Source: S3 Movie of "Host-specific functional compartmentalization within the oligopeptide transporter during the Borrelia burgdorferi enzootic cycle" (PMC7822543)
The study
The authors use transposon mutants of individual oligopeptide-binding proteins (OppA1, OppA2, OppA5) of the Lyme disease spirochete B. burgdorferi, and strains with the gene put back, to test what each protein does in culture, in mice and in ticks.

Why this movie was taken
It is part of the basic description of the strains grown in culture. According to its caption it shows oppA2c, the oppA2 transposon mutant carrying a copy of the oppA2 coding region on plasmid cp26, behind the oppA1 promoter; the companion movies are captioned as wild type and the oppA2 mutant. (The main text cites the three movies for wild type and the oppA1 and oppA2 mutants, so the strain is taken from the caption.) The spirochetes are in BSK-II culture medium, by the main text. Single panel, darkfield microscopy: unstained cells scatter light and look bright on a dark background; there is no fluorescent marker. Frame interval, duration, magnification and scale are not given.

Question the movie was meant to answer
Do spirochetes of this strain move, and if so, how?

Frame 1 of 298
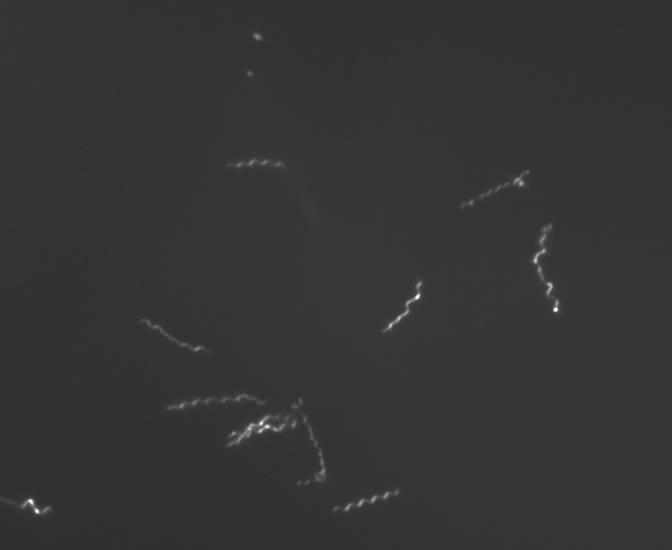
Each bright thread is a single *Borrelia burgdorferi* cell, a long, thin spirochete whose motility machinery lies inside its outer membrane. Other work shows that bundles of periplasmic flagella, anchored near both poles, wrap around the protoplasmic cylinder and bend it into a flat wave. Ion-driven motors rotate the bundles and send the wave along the body. When the two ends' motors turn in opposite senses, the cell runs. When they turn in the same sense, it flexes in place.

OppA2 is a lipoprotein that binds peptides for the oligopeptide transporter, and this bacterium depends on imported peptides because it cannot make most amino acids. Here the *oppA2* mutant carries the gene again, so the movie asks whether these cells move, and how.

About ten cells are in view, most with the regular undulations expected of intact flagellar bundles. Several are nearly straight along their axis, whereas one below the centre bends sharply near one end, and another is kinked along its length, shapes compatible with flexing. Two or more cells lie side by side and may be entangled, or a pair may be dividing. One frame cannot show whether any wave is travelling or any cell is swimming.

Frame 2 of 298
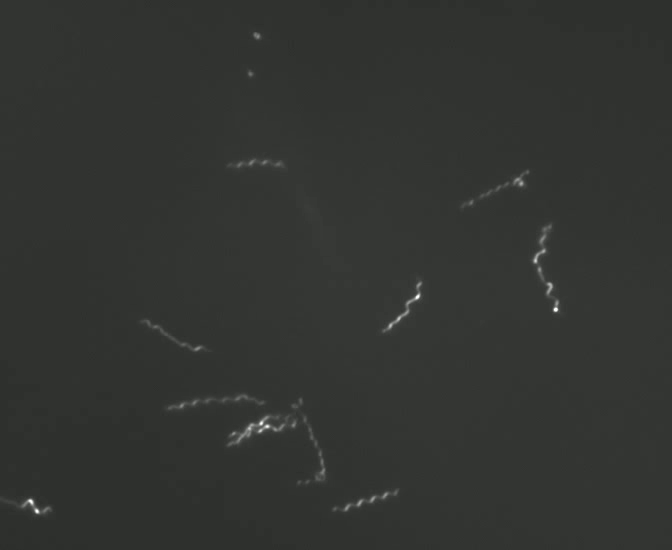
The cells in focus hold their positions and shapes over this single step. The bends of the kinked cell, the sharp turn near the end of the cell below the centre, and the undulations of the straighter cells all stay in register, so no wave can be seen travelling along any body.

This does not show that the flagellar motors are idle. With an unknown frame interval, the step may simply be too short for a wave to advance visibly, especially if the medium slows the cells. A stalled or stuck cell would look the same, because a static helical or wavy shape shows that the flagellar bundles are bending the cell but not that they are turning.

A very faint, blurred streak near the middle of the field is possibly a spirochete outside the focal plane. It only looks better defined here because the first frame is more coarsely compressed, so this is not movement.

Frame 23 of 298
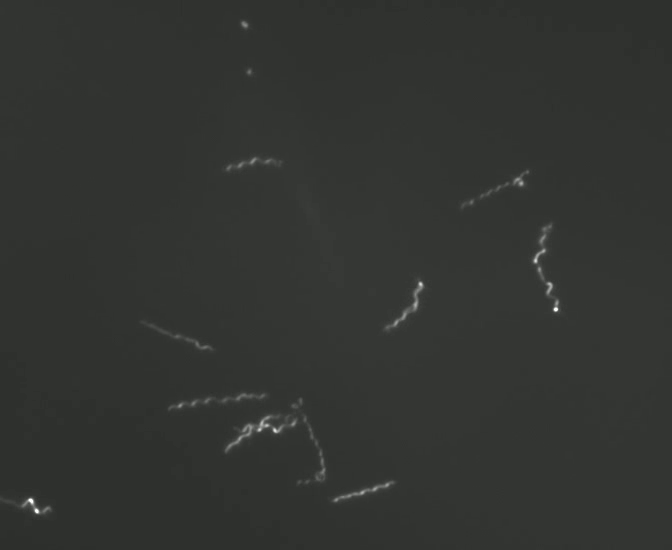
The cells now split into two groups: some change shape in place, while others stay rigid. None swims away.

The cell right of centre repeatedly rearranges its bends, straightening and then curving again near one end, and the faint cell to the left goes from bowed to nearly straight. One of the paired cells also reshapes and swings its free end outward. This fits flexing driven by flagellar motors, although a bent cell rolling about its axis could look similar. The lowest cell's undulations flatten, probably because it rolled and its flat wave is now seen nearly edge-on. Its small sideways shift could be passive, because one of the two small particles drifts at least as far in a similar direction; the other stays put and is probably stuck.

The kinked cell, the sharply bent cell and the cell at the lower left edge keep their shapes and positions. They are probably stuck or stalled, which weakens my first suggestion that the first two bent shapes reflected flexing.

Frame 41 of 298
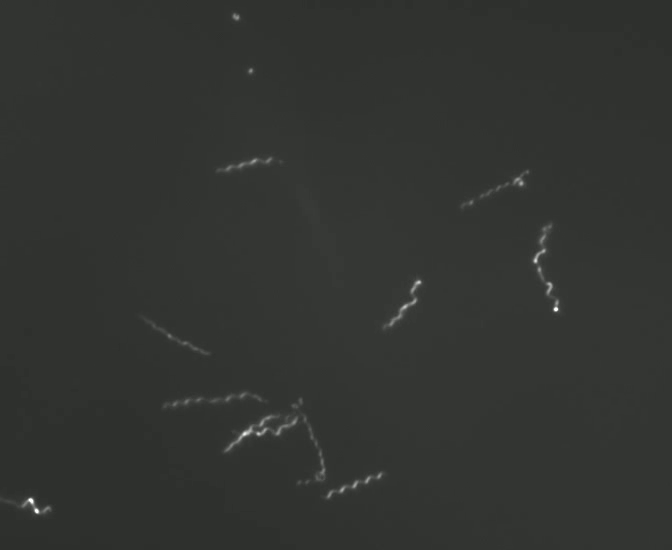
The mobile cells keep reshaping without swimming off, as expected if their flagella are turning but producing little net thrust. The lowest cell's undulations return, flatten again and deepen once more. This supports my rolling explanation: a flat wave alternates between edge-on and face-on views, probably as the body counter-rotates against its periplasmic flagella. Its slight, mostly sideways displacement is no larger than the drift of the one loose particle, so it is not clearly swimming.

The uppermost cell is different: both its ends slide outward along its axis by about half an undulation while its crests stay in place in the medium. Drift would carry the crests along, so this looks like a wave moving along the body and giving a little thrust.

The cell right of centre curls and straightens its upper end while its lower end barely moves, and the faint left cell's end repeatedly hooks and relaxes, so its earlier straightening was one phase of a reversible movement. The paired cells rearrange their bends between nearly fixed ends, so they may be entangled or attached there.

The kinked, sharply bent and lower-left cells remain rigid, strengthening the case that they are stuck or stalled.

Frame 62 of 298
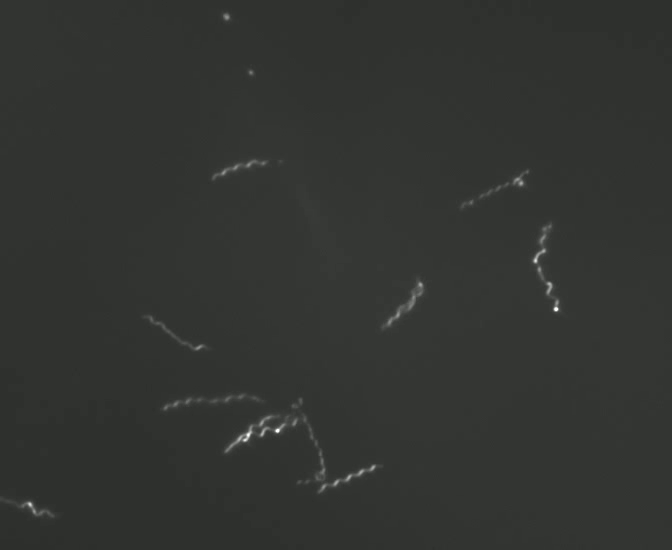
The cell above the pair gives the first clear travelling wave: about two undulations pass along its whole body toward the end nearer the pair, while its ends hardly move. Its flagellar motors are therefore probably turning steadily, but the wave slips or the cell is held.

The other active cells bend in place. The cell right of centre folds its upper end into a tight hook while its lower end hardly moves, and the faint left cell bows and hooks one end again. The uppermost cell bows, straightens and curves, and both its ends slide outward by another half undulation. The spot that stays beyond its inner end is separate from the cell, so it does not show a tether.

The lower-left cell corrects my earlier reading: its bends loosen and its free end extends, so it is not rigid. It could have been stalled or slow, and a partial release or motor-driven flexing would both fit. The kinked and sharply bent cells remain unchanged.

The lowest cell shifts gradually, partly sideways and by no more than one drifting particle; the other particle stays put, so passive drift suffices. The paired cells rearrange early, then nearly hold their shape, consistent with mutual restraint.

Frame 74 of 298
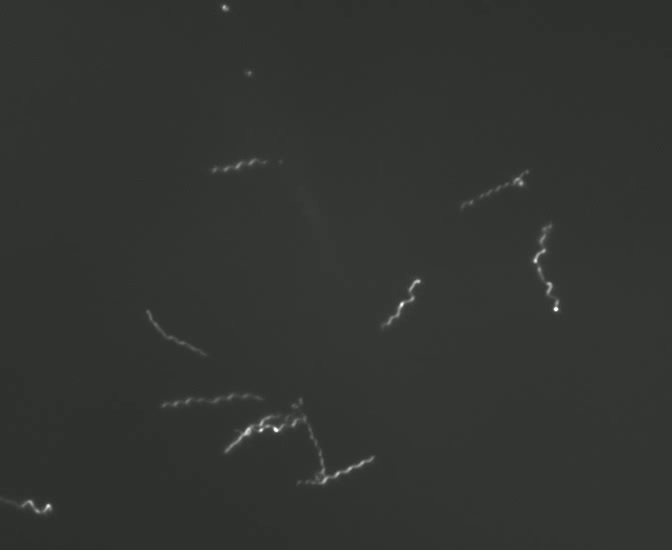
The active cells still spend their motor torque on bending and waves rather than travel. In the cell above the pair, about one more undulation runs toward the end nearer the pair while its ends stay nearly in place, the same direction as before. This persistence suggests motors that are not switching often.

The cell right of centre switches repeatedly between a folded upper end and an open zigzag, with its lower end in place. This recurrence suggests sustained flagellar rotation with that end held, although the sampling is too coarse to give a rate. The faint left cell relaxes the hook at one end, then curves the other, so either end can bend.

The lower-left cell draws its free end back and coils it into deeper bends, reversing its earlier extension. Motor-driven flexing now explains it better than a simple release.

The lowest cell flattens and regains its undulations, consistent with rolling, while shifting mostly sideways about as far as one drifting particle, so swimming remains unproven. It now overlaps the sharply bent cell, but contact cannot be judged in projection. That cell, the kinked cell and the one above it stay rigid.

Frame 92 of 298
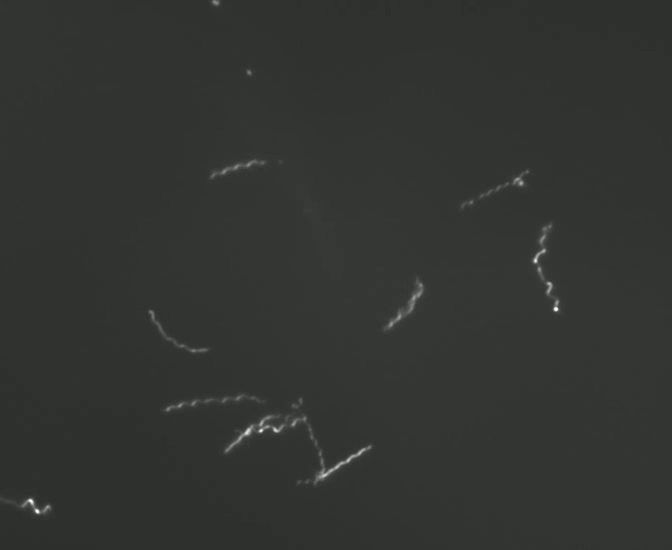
The active cells keep flexing and rolling around nearly fixed positions, so motor torque still yields no clear propulsion. The cell right of centre goes on alternating between a sharp zigzag and a smeared, doubled arc, every three or four frames, while its lower end stays almost in place. Bending faster than the image capture or frame blending can resolve would explain the smearing, so the doubled outlines are less reliable as shapes, but the repeats support an active, restrained cell.

In the cell above the pair the travelling wave runs down: its outer half becomes still first, then the inner half slows, as if the motors paused. The uppermost cell flattens and regains its waves several times while both ends hold their place, consistent with rolling without advance.

The faint left cell curves one end, partly relaxes, then curves it more strongly, again a reversible flexion. The lowest cell keeps its undulations for about half the interval, then flattens, as rolling predicts. Its free-looking end shifts sideways about as far as the drifting particle, so this is not evidence of swimming.

The pair barely changes, and the kinked cell remains rigid.

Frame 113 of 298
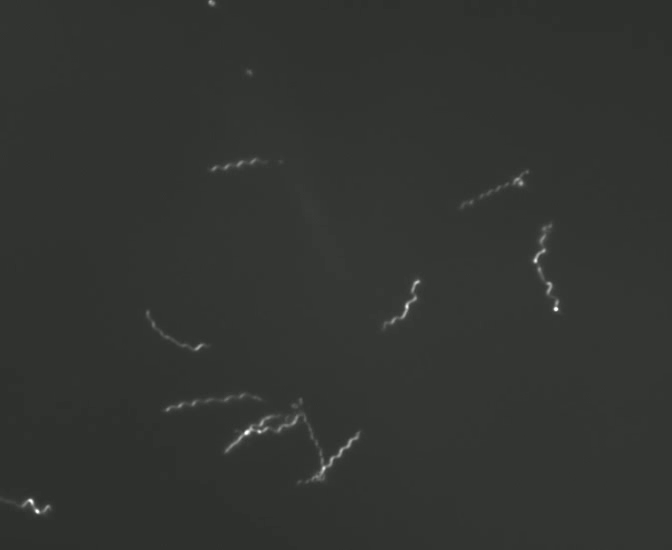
The lowest cell is rolling and now also pivoting: its flattened body regains undulations before mid-interval and keeps them, while its free end swings toward a steeper angle, farther than the drifting particle moves. The other end stays where it overlaps the sharply bent cell. My earlier drift explanation therefore no longer easily covers this swing. Attachment or entanglement at the overlap would explain why flagellar torque turns the cell about that point without carrying it away, though overlap alone does not prove contact.

The uppermost cell passes about one full undulation toward its inner end early in the interval, with both ends fixed, then stops dead: its motors probably turned and then paused.

The faint left cell holds its bow, straightens quickly, then bows again and ends with a tight kink at its right end, a fast, reversible flexion around an unchanged position. The cell right of centre cycles between zigzag and doubled outline until late in the interval, then passes slowly through clear single shapes, probably because its bending slowed.

The lower-left cell is now still, so its activity seems intermittent; the kinked cell remains rigid. No cell runs.

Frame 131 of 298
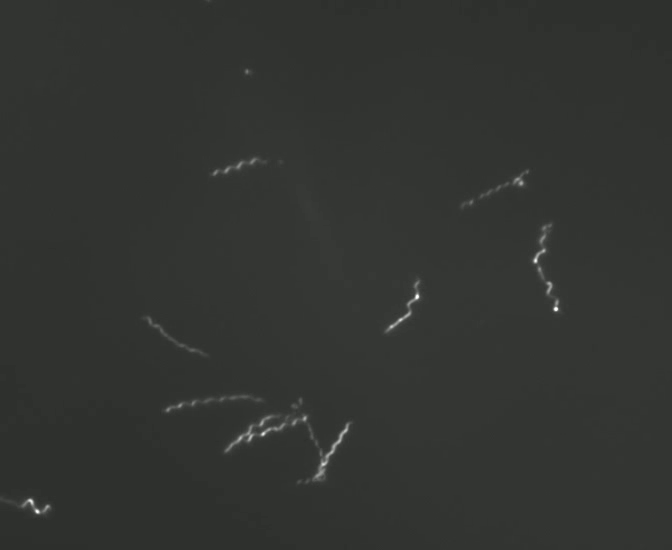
The lowest cell keeps pivoting about the end that overlaps the sharply bent cell, its free end swinging steadily to a steeper angle. A swing in one sense over two intervals would fit motor torque acting on a held end. It also turns the way the loose particle has been drifting, as flow would turn a body held at one end, and that particle is now at the edge of the field and no longer a good gauge. Contact remains unproven.

The faint left cell stays bowed and kinked for about half the interval, then abruptly straightens and curves gently again. Such hold-and-switch behaviour could reflect changes in motor direction, which cannot be seen here. The cell right of centre sharpens its zigzag, then its lower half quickly straightens while that end stays near its place. The lower half is therefore also active, even if its tip is held; local rolling could produce the same flattening.

The paired cells lose their tight bend and lie as two separately undulating bodies, still meeting at one end, which points to local attachment or entanglement there. The kinked, sharply bent and lower-left cells stay still, and no cell swims away.

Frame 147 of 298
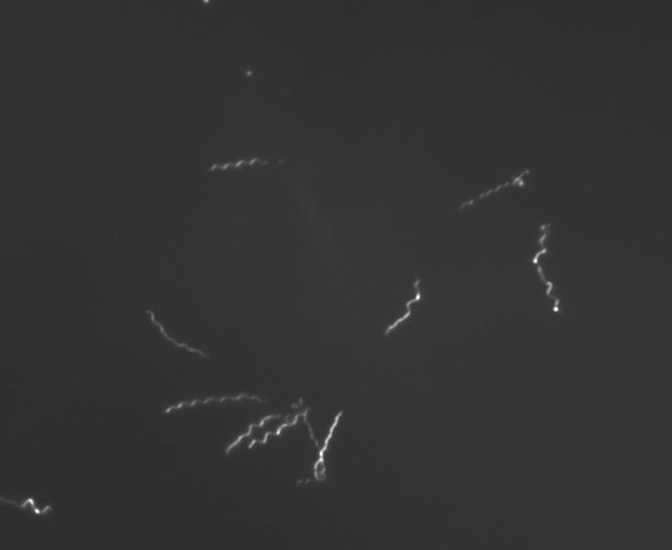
The paired cells turn out to be separable at the end where they crossed: the lower one overlaps its neighbour for most of the interval, then its free end quickly swings clear. This argues against a firm joint or an unfinished division there. Its other end stays beside the tip of the sharply bent cell, where attachment or entanglement remains possible.

The lowest cell first deepens its undulations, then flattens again, as rolling predicts, while its free end swings still steeper. Its lower part now bows away from the sharply bent cell, leaving a small open loop between them, but the two still converge at the base. That favours a held end with motor torque bending the body just above it.

The cell right of centre regains waves in its lower half and partly loses them without that end moving away, so local rolling fits. The uppermost cell also flattens, recovers its waves and swings one end; the faint left cell bows more deeply. The kinked and lower-left cells stay still, and no cell runs.

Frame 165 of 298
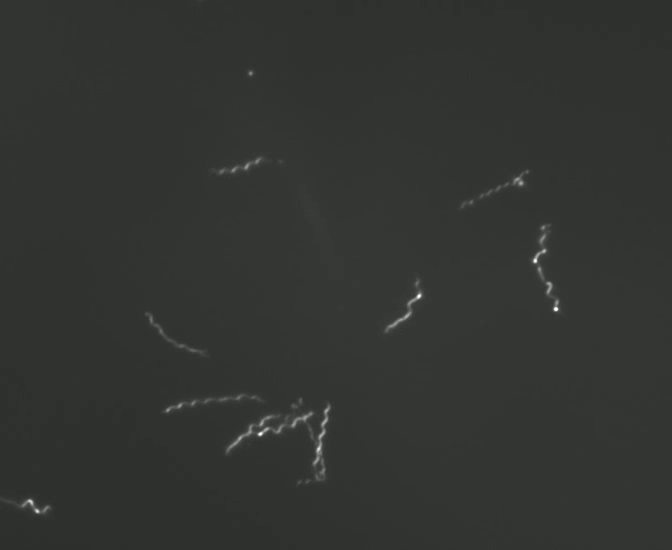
The uppermost cell's wave has reversed: more than two undulations now run toward its outer end, opposite to the direction seen around frame 100, and its body alternates between sagging and arching as they pass. A change of motor direction would explain this. Its ends stay almost in place, so the wave still gives no advance, either because it slips or because the cell is restrained.

The lowest cell keeps rolling and pivoting: its waves are lost, return, flatten again and return, while its free end swings on in the same sense until the body is nearly upright. Whenever it straightens, its lower tip can be seen on the far side of the sharply bent cell, so the two already cross, and the small loop was a wave of the rolling body crossing its neighbour. The sharply bent cell does not move.

The lower paired cell draws its free end back against its neighbour, extends it briefly, then folds it back, so its earlier separation was temporary, as flexing predicts. The cell right of centre holds its fold, opens into a straighter wave, then abruptly folds again; recovery of the same shape favours active bending or rolling.

The faint left cell keeps its bow; the kinked and lower-left cells stay still. None runs.

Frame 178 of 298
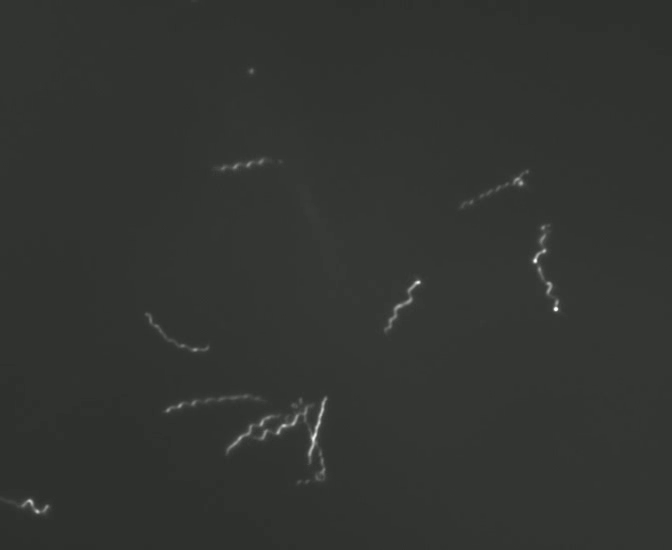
The lowest cell's base is not firmly held: its lower end, already across the sharply bent cell, lifts clear of that cell's bend about midway through the interval, so the two bodies now cross like an X. This corrects my held-end explanation; a loose entanglement, or a contact that gave way, fits better. Both ends of the body also shift upward along its axis by about half an undulation. That could be a little thrust from its flagella or drift; no loose particle remains close enough to compare. The cell keeps its waves until late, then flattens, so it is still rolling.

The uppermost cell passes nearly two more undulations toward its outer end, and late in the interval both its ends begin to edge the opposite way, as a backward-running wave should push it.

The cell right of centre twice gains waves in its lower half, losing them once in between, with that end in place, as rolling or flexing predicts. The lower paired cell's free end repeatedly folds and opens. The faint left cell hooks one end early and holds it. The kinked and lower-left cells stay still.

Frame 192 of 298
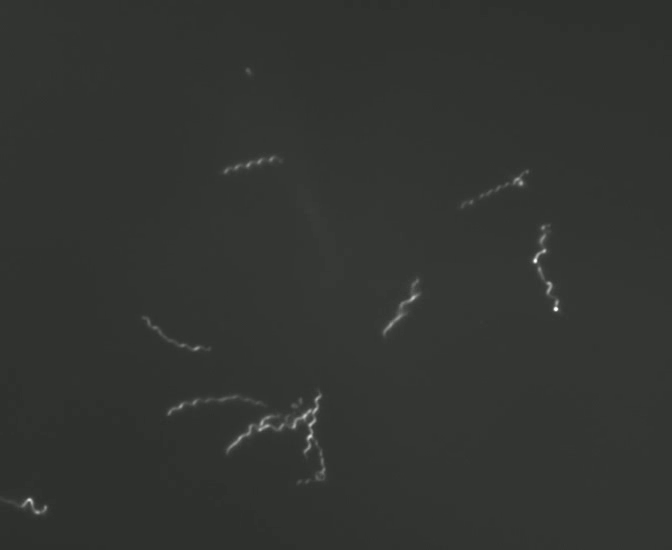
The uppermost cell is now propelled: both its ends slide inward along its axis by more than half an undulation while its crests stay in place in the medium, so the body threads forward through its own wave. It goes against the direction in which the loose particle drifted, so flow does not explain it.

The lowest cell is rolling more slowly here: its body stays nearly straight for the first part of the interval, then its waves return gradually and stand out along its whole length by the end. It also creeps upward and sideways past the sharply bent cell, while its neighbour stays put. This supports a loose crossing rather than a fixed hold, but with no loose particle left in view, weak thrust cannot be separated from local drift.

The cell right of centre changes much faster, with its lower half losing and regaining waves repeatedly around the same position and its outline smearing at times. Rolling, bending or both would fit. Cells in the same medium thus show different tempos, probably reflecting differences in motor activity or mechanical restraint.

The lower paired cell folds its free end back against its neighbour, and the faint left cell relaxes its hook, regains part of it, then opens again. The kinked and sharply bent cells remain rigid, and none makes a sustained run.

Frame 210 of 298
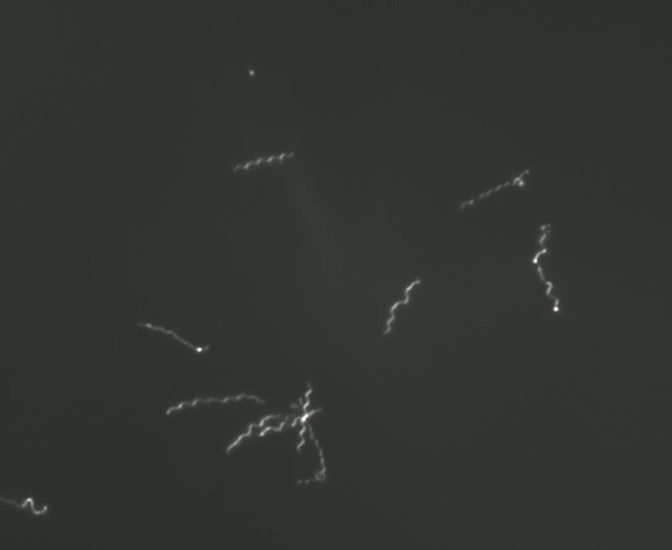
The uppermost cell makes a second step of thrust: after holding position for about half the interval, both its ends shift inward together along its axis by about one undulation while its crests again stay in place. A drifting body would carry its crests with it, so the wave must be moving backward along the cell as the cell advances. This also rules out a tether at either end. With the previous step it has covered about a third of its length, still short of a sustained run.

The lowest cell flattens, then quickly regains its waves, consistent with faster rolling than in the last interval. It also slips sideways across its neighbours without carrying them along, which supports a loose crossing. A short tip now appears on its far side, probably the inner end of the lower paired cell, uncovered by that slip. About then, that cell's free end opens from its neighbour again.

The cell right of centre resolves early into a zigzag and keeps it, so its fast bending has paused or slowed. The faint left cell straightens, then holds a tight kink near its right end. The kinked, sharply bent and lower-left cells stay still.

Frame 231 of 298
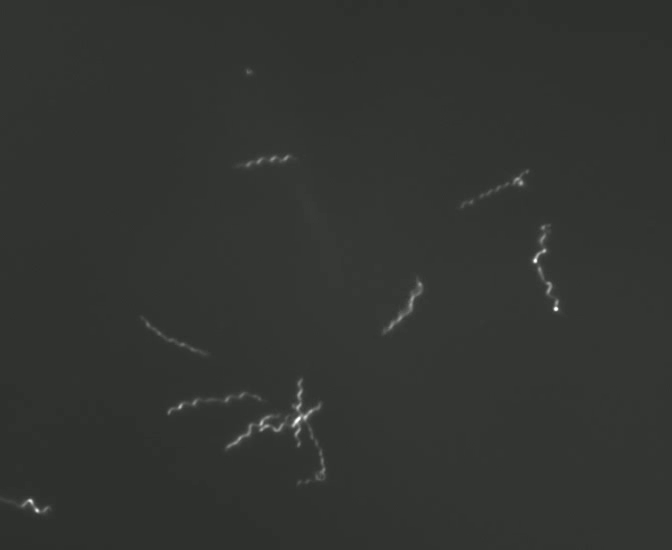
The uppermost cell's motors still turn, but without advance: about two undulations run toward its outer end early in the interval, then stop, while both ends hold their new place. The wave therefore can slip or push depending on restraint, and the inward thrust was not sustained.

The lower-left cell's motors are probably intermittently active: after several nearly still intervals it quickly loosens its bends and extends its free end, draws it back, then partly extends it again. Its earlier stillness was therefore a pause, not permanent sticking.

The cell right of centre shows the same stop-and-start behaviour on a different schedule. It holds its zigzag almost throughout, then abruptly smears into a doubled arc with its lower end in place, suggesting that fast bending resumed. The faint left cell loses its kink early and then keeps a shallow bow. Changes in motor direction or mechanical release could both produce such switches.

The lowest cell loses and regains its waves while its upper end swings to vertical, so rolling and pivoting continue. The tip on its far side becomes clearer, but its owner remains uncertain. The lower paired cell's free end repeatedly opens and folds back. The kinked and sharply bent cells stay rigid, and none runs.

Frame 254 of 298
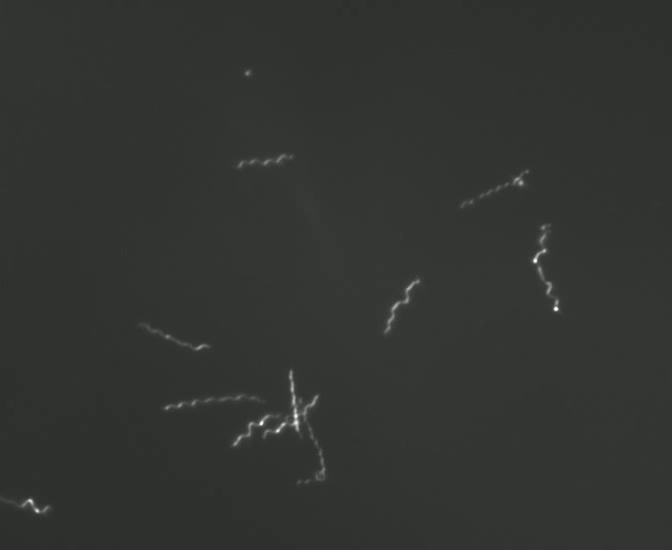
The lowest cell may be gaining a little thrust from its rolling: its waves shrink early and it ends almost straight, while both its ends shift upward along its axis by roughly one undulation. No loose particle is in view to measure the flow, and the one that remains appears stuck, so drift or a pull from its entangled neighbours could also do this. Its upper end swings on past vertical in the same sense as before.

The cell right of centre cycles between a zigzag and doubled or split outlines every few frames for most of the interval, with brief holds in the zigzag, its lower end almost in place. The lower paired cell's free end opens, folds and reopens, while its partner's outer half gains waves. The tip beyond the crossing steepens although the sharply bent cell stays rigid, so it probably belongs to a mobile cell, perhaps one of the pair.

The cell above the pair wakes briefly in mid-interval: nearly one undulation runs along it toward the end nearer the pair, the same direction as its earlier waves, then it stops. The faint left cell hooks one end early and holds it. The kinked and lower-left cells stay still, and none runs.

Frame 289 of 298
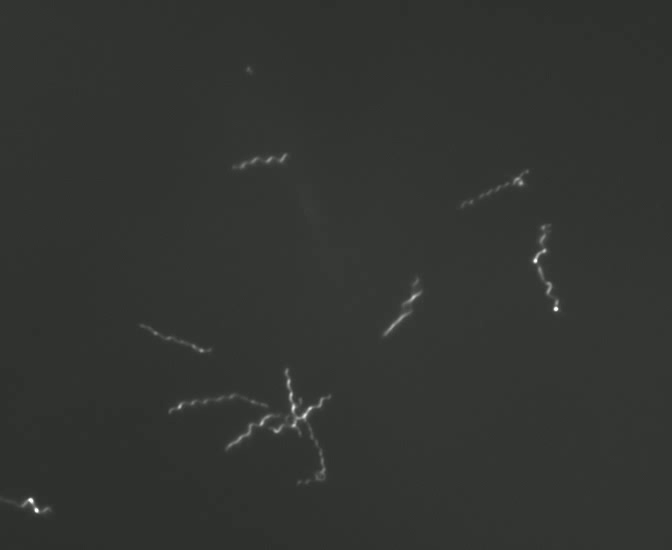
The tangled cells are probably driven by their own motors, without sustained propulsion. The tip beyond the crossing swings lower and rises again repeatedly, tending to lower as the lower paired cell's free end folds and rise as it opens. This coordination suggests both ends belong to one cell passing through the crossing, though a pull between neighbours could also couple them. The lowest cell stays almost straight, then regains waves late, consistent with rolling, but makes no further clear axial advance, so its possible thrust was not sustained.

The cell right of centre alternates between short holds in the zigzag and bursts in which its lower half straightens, blurs and recovers within about three frames, with that end in place; it ends on such a straightening. The faint left cell tightens its kink and releases it, while the cell above the pair suddenly bends its inner end late. The lower-left cell loosens its free end slightly late in the interval; the kinked and sharply bent cells stay still.

So far most *oppA2c* cells are active, flexing, rolling or passing waves, but none makes a sustained run. Without the companion strains, this cannot show whether *oppA2* affects motility.

